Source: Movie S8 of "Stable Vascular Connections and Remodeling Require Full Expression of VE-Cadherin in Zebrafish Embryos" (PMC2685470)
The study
The authors use splice-blocking morpholinos at different doses to reduce VE-cadherin, an endothelial-specific adhesion protein of adherens junctions, in zebrafish embryos, and examine how blood vessels form.

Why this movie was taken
It is the knockdown half of a pair of time-lapses of the trunk intersegmental vessels (ISVs); Movie S7 is the control-morpholino embryo. This embryo received a high dose of VE-cadherin morpholino. It carries Tg(fli1:EGFP), so endothelial cells are green. Single panel, lateral view of the trunk, anterior to the left; the ISVs are the roughly vertical vessels, and the dorsal longitudinal anastomotic vessel (DLAV) forms at their dorsal ends. Live anaesthetised embryo in agarose, confocal; stacks were processed as maximum intensity projections. The printed clock (h:min) runs from 00:00 (28 hours post-fertilisation) to 08:00 (36 hours); 81 frames, so about 6 min apart if evenly spaced. No scale bar is shown.

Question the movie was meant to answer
When VE-cadherin is knocked down, how do the ISVs, their protrusions and their contacts with neighbouring vessels behave over these 8 hours?

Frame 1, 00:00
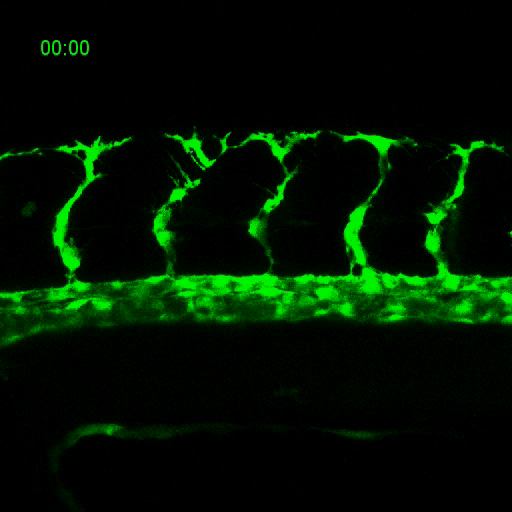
The intersegmental vessels (ISVs) are endothelial sprouts that climb from the dorsal aorta between the somites. A filopodia-rich tip cell normally leads each sprout, with stalk cells following. At the dorsal roof the tip cell branches forward and backward, meets its neighbours and builds junctions with them, forming the DLAV; lumens then open and blood can flow. VE-cadherin holds endothelial cells together at adherens junctions and accumulates where tips meet, so its knockdown tests whether sprouts can grow, stay coherent and turn touch into stable connection.

At 28 hpf, outgrowth has clearly gone ahead despite the knockdown: five ISVs rise from the brightly labelled axial vessels, and most have T-shaped tips bristling with filopodia at DLAV level. Contacts are patchy. The third and fourth ISVs appear to touch through a thin bridge, while gaps remain between others. The second ISV is interrupted: its dorsal cell is separated from the stalk but seems linked to the third ISV's branch, and the stalk's upper cell points long filopodia toward the gap. Weak adhesion may have let them part, though one frame cannot exclude a bridge too thin to detect. The sprouts look slender and lumpy, without a clear lumen; EGFP fills the cells, so junctions themselves are not visible.

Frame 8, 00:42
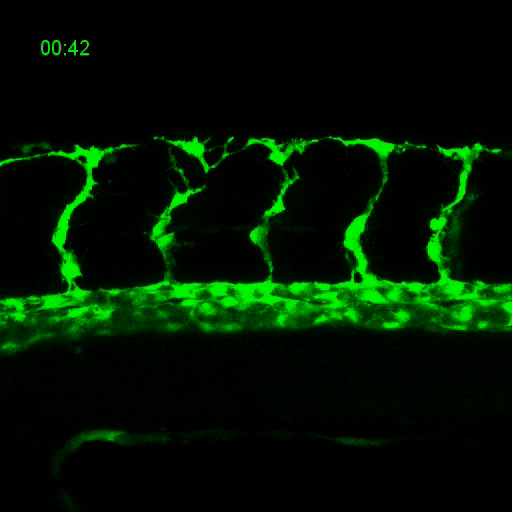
The endothelial tips are still closing the distance along the dorsal roof, so low VE-cadherin has not stopped them from searching for and reaching one another. The thin bridge between the third and fourth ISVs becomes a more continuous strand over the first half hour and persists, while the gaps between the first and second and between the fourth and fifth narrow as facing processes extend. This reach is probably driven by actin-based protrusion, which does not itself need VE-cadherin; whether touching membranes have built a junction cannot be told from EGFP.

The second ISV remains broken. Its dorsal cell rounds up around its body, keeping a thin process toward the third ISV, and the stalk's upper cell extends a longer, thicker protrusion up toward it without clearly rejoining. The stalk thus still behaves like a tip, perhaps because it lacks a stable partner. The third ISV's stalk also joins its dorsal cell through only a narrow, filopodia-bearing link. No ISV shows a clear lumen.

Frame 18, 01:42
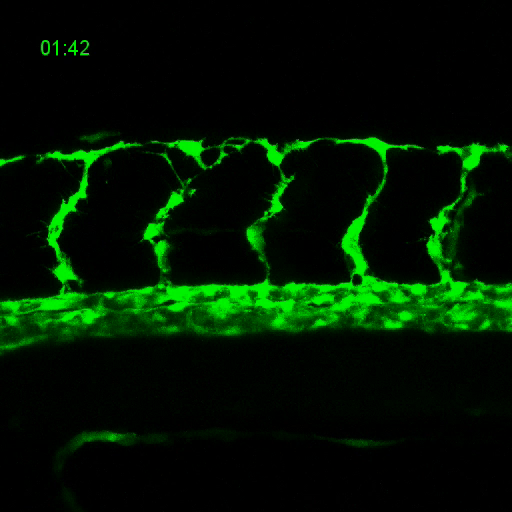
The endothelial cells are still proliferating and making contacts, but not every contact lasts. In the third ISV the lower stalk cell rounds up by 01:24, appears as two compact bodies stacked along the vessel at 01:30, and has respread by 01:42. This is almost certainly a mitosis, in which the daughters flatten back into the sprout, so low VE-cadherin has not blocked division here.

Two roof contacts are made and lost. A fine thread joins the fourth and fifth ISVs from about 00:48 to 01:00 and has gone by 01:12. The first ISV's anterior branch, continuous at 00:42, thins and parts from its neighbour at about 01:00, leaving a narrowed gap at 01:42. Weak junctions probably let protrusive tension pull them apart, though ordinary remodelling could also do so.

In the second ISV, the stalk's long protrusion reaches the roof and touches fine strands spanning toward the first ISV, while the dorsal cell's process loops into the third ISV's branch. The stalk thus regains thin links, not a full-width vessel. In the fifth ISV, a rounded cell body gathers beneath the roof and the stalk below it narrows; probably a stalk cell is moving up into the DLAV.

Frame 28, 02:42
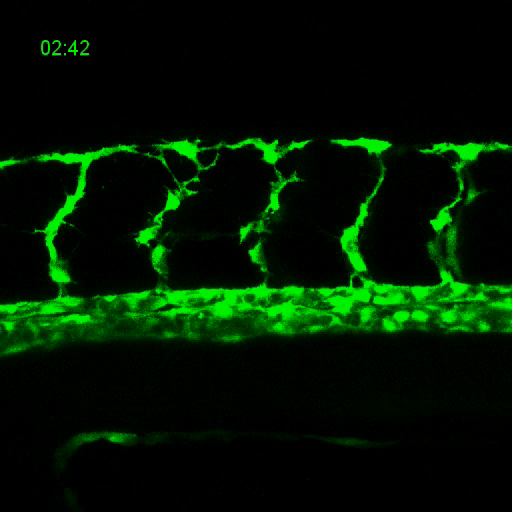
The tip cell of the fourth ISV divides at the dorsal roof and loses its contact with the third ISV before it does so. Its bridge thins and has parted by about 02:00, while its posterior branch shortens. The cell rounds up at 02:24, splits into two round daughters by 02:30, and the daughters have flattened along the roof by 02:42, with a gap still open. Normal tip cells also round up to divide, but their front filopodia stay active (PMC4610218). Pre-mitotic retraction probably supplied the pull here, and weak adhesion may have let the contact give way. The thin link to the cell's own stalk survives.

The fifth ISV loses the bright lower part of its stalk. Between 02:12 and 02:24 its basal cell falls abruptly in EGFP while the cell above and the aorta do not, leaving a dim remnant. The cell may have withdrawn from a dimmer neighbour or lost its EGFP; a general loss of signal is unlikely. The compact cell above now has no bright connection to the aorta.

In the third ISV, the two daughters separate into lumpy, filopodia-bearing cells with slender or doubtful links, and an upper cell sends out a forked sideways process. The first ISV's anterior branch regains contact, showing that breaks can be retried.

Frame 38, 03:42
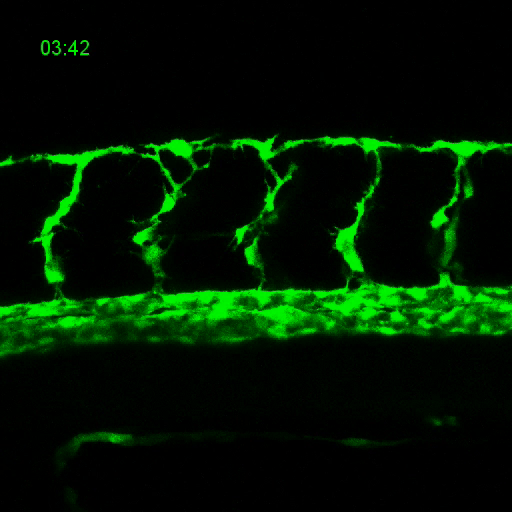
The endothelial tips rebuild lost roof contacts, so low VE-cadherin has not removed their ability to find one another again after a break. The fourth ISV's daughter cells and the third ISV's posterior branch narrow the gap left by the division, meet at about 03:24 and form a continuous strand by 03:42. Toward the fifth ISV, thin processes also bridge the former gap. Renewed protrusion after mitosis probably drives this, but EGFP continuity does not prove a mature junction.

The other roof links persist as thin strands. One joins the second ISV's dorsal cell to the third's anterior branch throughout, and fine processes now join the first ISV to the second, so every gap along the roof is at least narrowly bridged.

Below the roof, the second ISV's strands persist, with the anterior one thicker, while the third ISV swings its sideways process dorsally without reaching the roof. Its lower cells remain lumpy, filopodial and tenuously linked. In the fifth, the dim remnant of the lower stalk fades away. Persistent searching alongside poor stalk cohesion suggests that adhesion limits the system more than motility does. No ISV shows a clear lumen.

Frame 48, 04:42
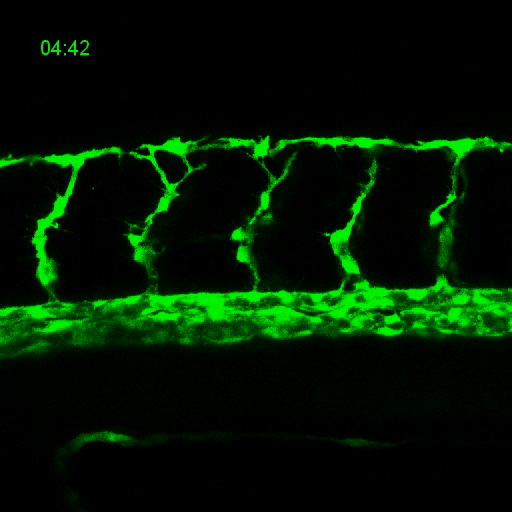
The endothelial cells keep trading contacts rather than consolidating them, and the weak point now includes links within a vessel. The fourth ISV's stalk, attached to its dorsal cells at 03:42, comes almost or wholly apart from them by about 04:00 and stays so to about 04:30. By 04:42 a faint link is beginning to return. The link that survived the tip cell's division has therefore not held firmly. Low VE-cadherin probably lets tension separate the cells, although a very thin bridge could escape detection.

Along the roof, the third's dorsal cell compacts from about 04:24, briefly opening a cleft toward its own anterior branch and narrowing its join to the fourth's strand, which nevertheless stays continuous. The strand to the second ISV also persists. The first ISV's branch joins the second more strongly by 04:36, then draws back within minutes, leaving a fine thread at 04:42.

The third ISV's sideways process climbs almost to the roof by 04:12, with no secure join visible by 04:42. Its lower cells become compact and less filopodial, but no division is evident. Protrusion still outpaces stable attachment.

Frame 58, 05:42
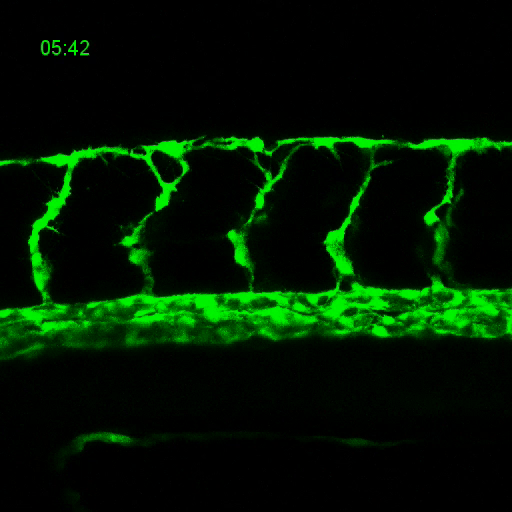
The endothelial cells regain several roof contacts this hour, which fits a defect in holding contacts more than in making them. The first ISV's branch, still parted from the second at 05:00, extends and meets it by about 05:12. It remains apposed at 05:42, with a narrow, looped join. The fourth ISV's stalk reaches back to the roof by a slender process while sending out a new side branch. The third ISV's sideways process now appears to touch the fourth's roof strand.

The second ISV's two strands to the roof persist as a smooth-sided loop, and its side filopodia withdraw, perhaps because those contacts are stabilising. Such a loop between separate strands is not evidence of a lumen.

Lower down, the second ISV's upper cell draws away from the cells beneath until only a fine thread joins them, and the third's mid-stalk link stays doubtful. Tension on weakly adherent junctions could explain this, though migration of the upper cell could too. Roof repair is therefore not yet producing continuous vessels.

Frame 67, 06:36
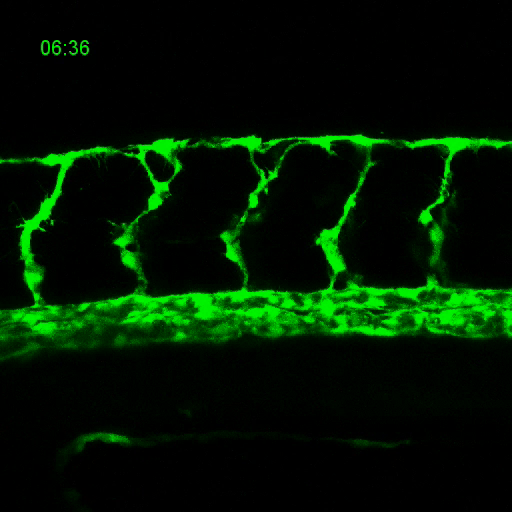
The endothelial cells now hold most of their regained roof contacts for the whole hour, so even under strong knockdown some links can last. The third ISV's anterior strand to its dorsal cell thickens, while its sideways process stays joined to the fourth's roof strand. The vessel thus meets the roof by two arms, much like the second ISV's persistent loop. Two separate attachments have probably both survived, rather than merging into one tube.

The fourth ISV keeps its slender roof link while its side branch withdraws to a stub. Contact may be quieting protrusion there, but just anterior to it the roof strand sends a stout spur down toward the stalk, tipped with filopodia, so searching has not ended.

Cohesion remains poor elsewhere. The join between the first and second ISVs, broad near 06:00, thins to a fine strand at 06:06 to 06:12 without breaking, and filopodia bristle beneath the first's branch. The second's middle cell also extends filopodia while a slender link connects it to the cell above. No ISV shows a clear lumen, so partial stabilisation has not yet produced an evident tube.

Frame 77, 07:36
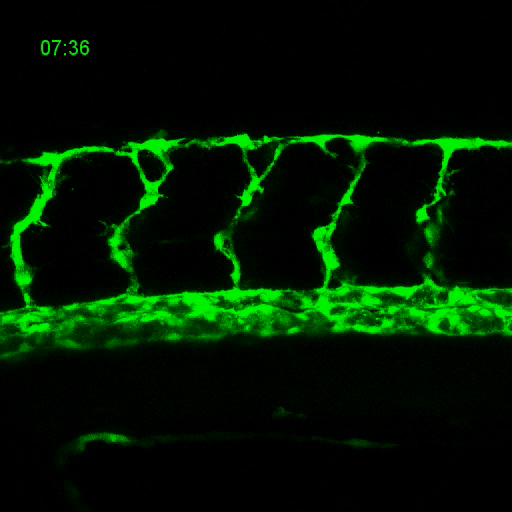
The endothelial network is now mostly holding its pattern of contacts, but narrow joins and poorly cohesive stalks persist. The fourth ISV's upper end broadens where it meets the roof, so a link that had nearly failed is being reinforced. The spur from its roof strand lengthens meanwhile, and by 07:30 its fine tip reaches the stalk, a possible second arm. The two-armed attachments of the second and third ISVs survive unchanged in layout.

The first ISV's roof branch becomes smoother and loses most of its underside filopodia. Its tip stays joined to the second ISV by a strand that is notched and narrow at 07:18 to 07:24 and stronger by 07:36, which suggests contact and quietening may go together. The first ISV's own stalk still bears filopodia, as does the fifth's upper stalk.

In the third ISV, a lower cell opens an oval dark space bounded by thin strands. This could be a vacuole, an early lumen pocket or a gap between processes; it does not continue along the vessel. Beneath the fifth ISV's compact cell, the dim strand that has run behind this vessel since early on, possibly the opposite side's ISV, becomes beaded. No ISV shows a continuous lumen.

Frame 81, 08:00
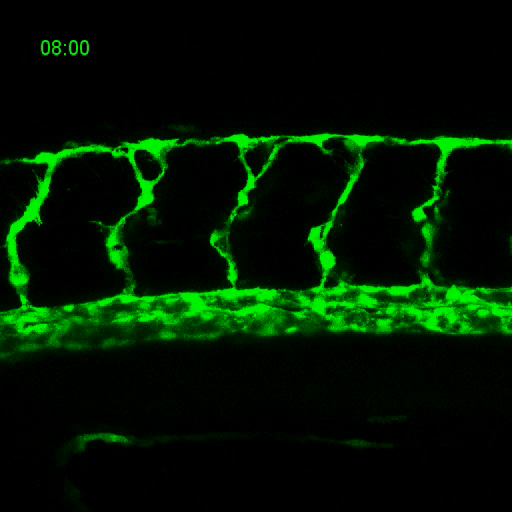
The endothelial cells end the movie with their contact pattern largely unchanged: they have reached the roof and one another, but many links stay slender and some cells are still searching. The first ISV's join to the second is stronger than before, though still perforated. The second's middle cell sends a longer filopodium forward, although slender links tie it to its neighbours. The two-armed attachments of the second and third ISVs persist, with the fourth's spur still close to its stalk.

Small dark spaces remain in the second and third ISVs' lower cells, and a slit opens beside the fourth's mid-stalk cell. These could be vacuoles or gaps between processes; none forms a continuous lumen. A faint EGFP-positive cell crawls from between the first and second ISVs to beyond the second within about 18 minutes. It is probably a wandering myeloid cell, not a sprout.

Over eight hours, outgrowth, division and contact-making continued, while stable cohesion and tube formation lagged. In the companion control (Movie S7), neighbouring ISVs stayed joined once bridged, and dark lumen-like cores opened along stalks. The contrast fits reduced VE-cadherin adhesion, but it is one embryo each, and poor blood flow could also keep lumens closed.

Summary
ISVs grow from the dorsal aorta as endothelial sprouts. Their tips meet at the dorsal roof to form the DLAV, and VE-cadherin at adherens junctions normally helps turn touch into stable connection. In this high-dose morphant, five sprouts had largely reached the roof by 00:00, but the second was interrupted. Endothelial cells kept dividing (third ISV, about 01:24–01:42; fourth ISV tip cell, 02:24–02:30) and repeatedly made, lost and remade contacts. A fine fourth–fifth thread lasted only from 00:48 to 01:00. The third–fourth bridge parted by about 02:00 and re-formed by 03:42, and the first and second parted again at 04:48–05:00. The fourth stalk nearly or wholly lost its roof link at about 04:00–04:30 and regained it by about 05:00. The fifth lost its bright basal stalk at 02:12–02:24. From 06:36 the overall pattern mostly held, and at 08:00 the DLAV strand was nearly continuous. Many links stayed slender, stalks stayed lumpy, and no ISV showed a continuous lumen. Outgrowth therefore continued, while stable cohesion lagged, probably because adhesion was weak.

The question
Largely answered for this pair of embryos. The morphant ISVs extend and reach the roof, so tips can still search and touch. Holding is what differs: in the control (Movie S7) all four roof contacts followed were kept once bridged, whereas here contacts between the third and fourth, the fourth and fifth, the first and second, and the first and its anterior neighbour were each lost at least once. Links within stalks also thin or part. Thin protrusions decline in both embryos but stay more abundant in the morphant, and the second ISV still sends out a long filopodium at 08:00. By 06:36–08:00 several contacts last, so some adhesion remains. A perforated roof join alone is not a defect, since the control keeps one too. Control stalks open long dark lumen-like cores, clearly from about 04:00 in one of them; none appears here. Weak junctions could explain this, but severe morphants lack trunk circulation (Movies S5 and S6), and blood flow also helps stabilise and lumenise new connections (PMC8977097). EGFP fills cells, so it shows neither junctions nor very fine bridges. More embryos and mRNA rescue are needed to blame the knockdown specifically.

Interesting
1. The second and third ISVs meet the roof by two arms that persist to 08:00, and a spur from the fourth's roof strand may be starting another. A control ISV also formed a two-armed loop, but its extra arm had gone by about 06:50, so the oddity may be failure to prune or merge arms. With so few loops, confidence is moderate. Mosaic labelling with a ZO-1 junction marker would show which cells form each arm.

2. The fourth ISV lost its roof bridge before its tip cell divided (about 02:00–02:30). Mitotic rounding may challenge weak junctions, but other contacts broke with no division seen beside them, so it cannot be the only cause. Nuclear and junction reporters could compare breakage around many divisions, and blocking division would test whether breaks become rarer.

3. The fifth ISV's basal cell lost most of its EGFP within about 12 minutes while its neighbours did not. It may have withdrawn, lost its cytoplasm or died; I am sure of the drop, not its cause. A nuclear reporter with a death dye would distinguish these, and show whether stalk cells often leave the aorta after knockdown.

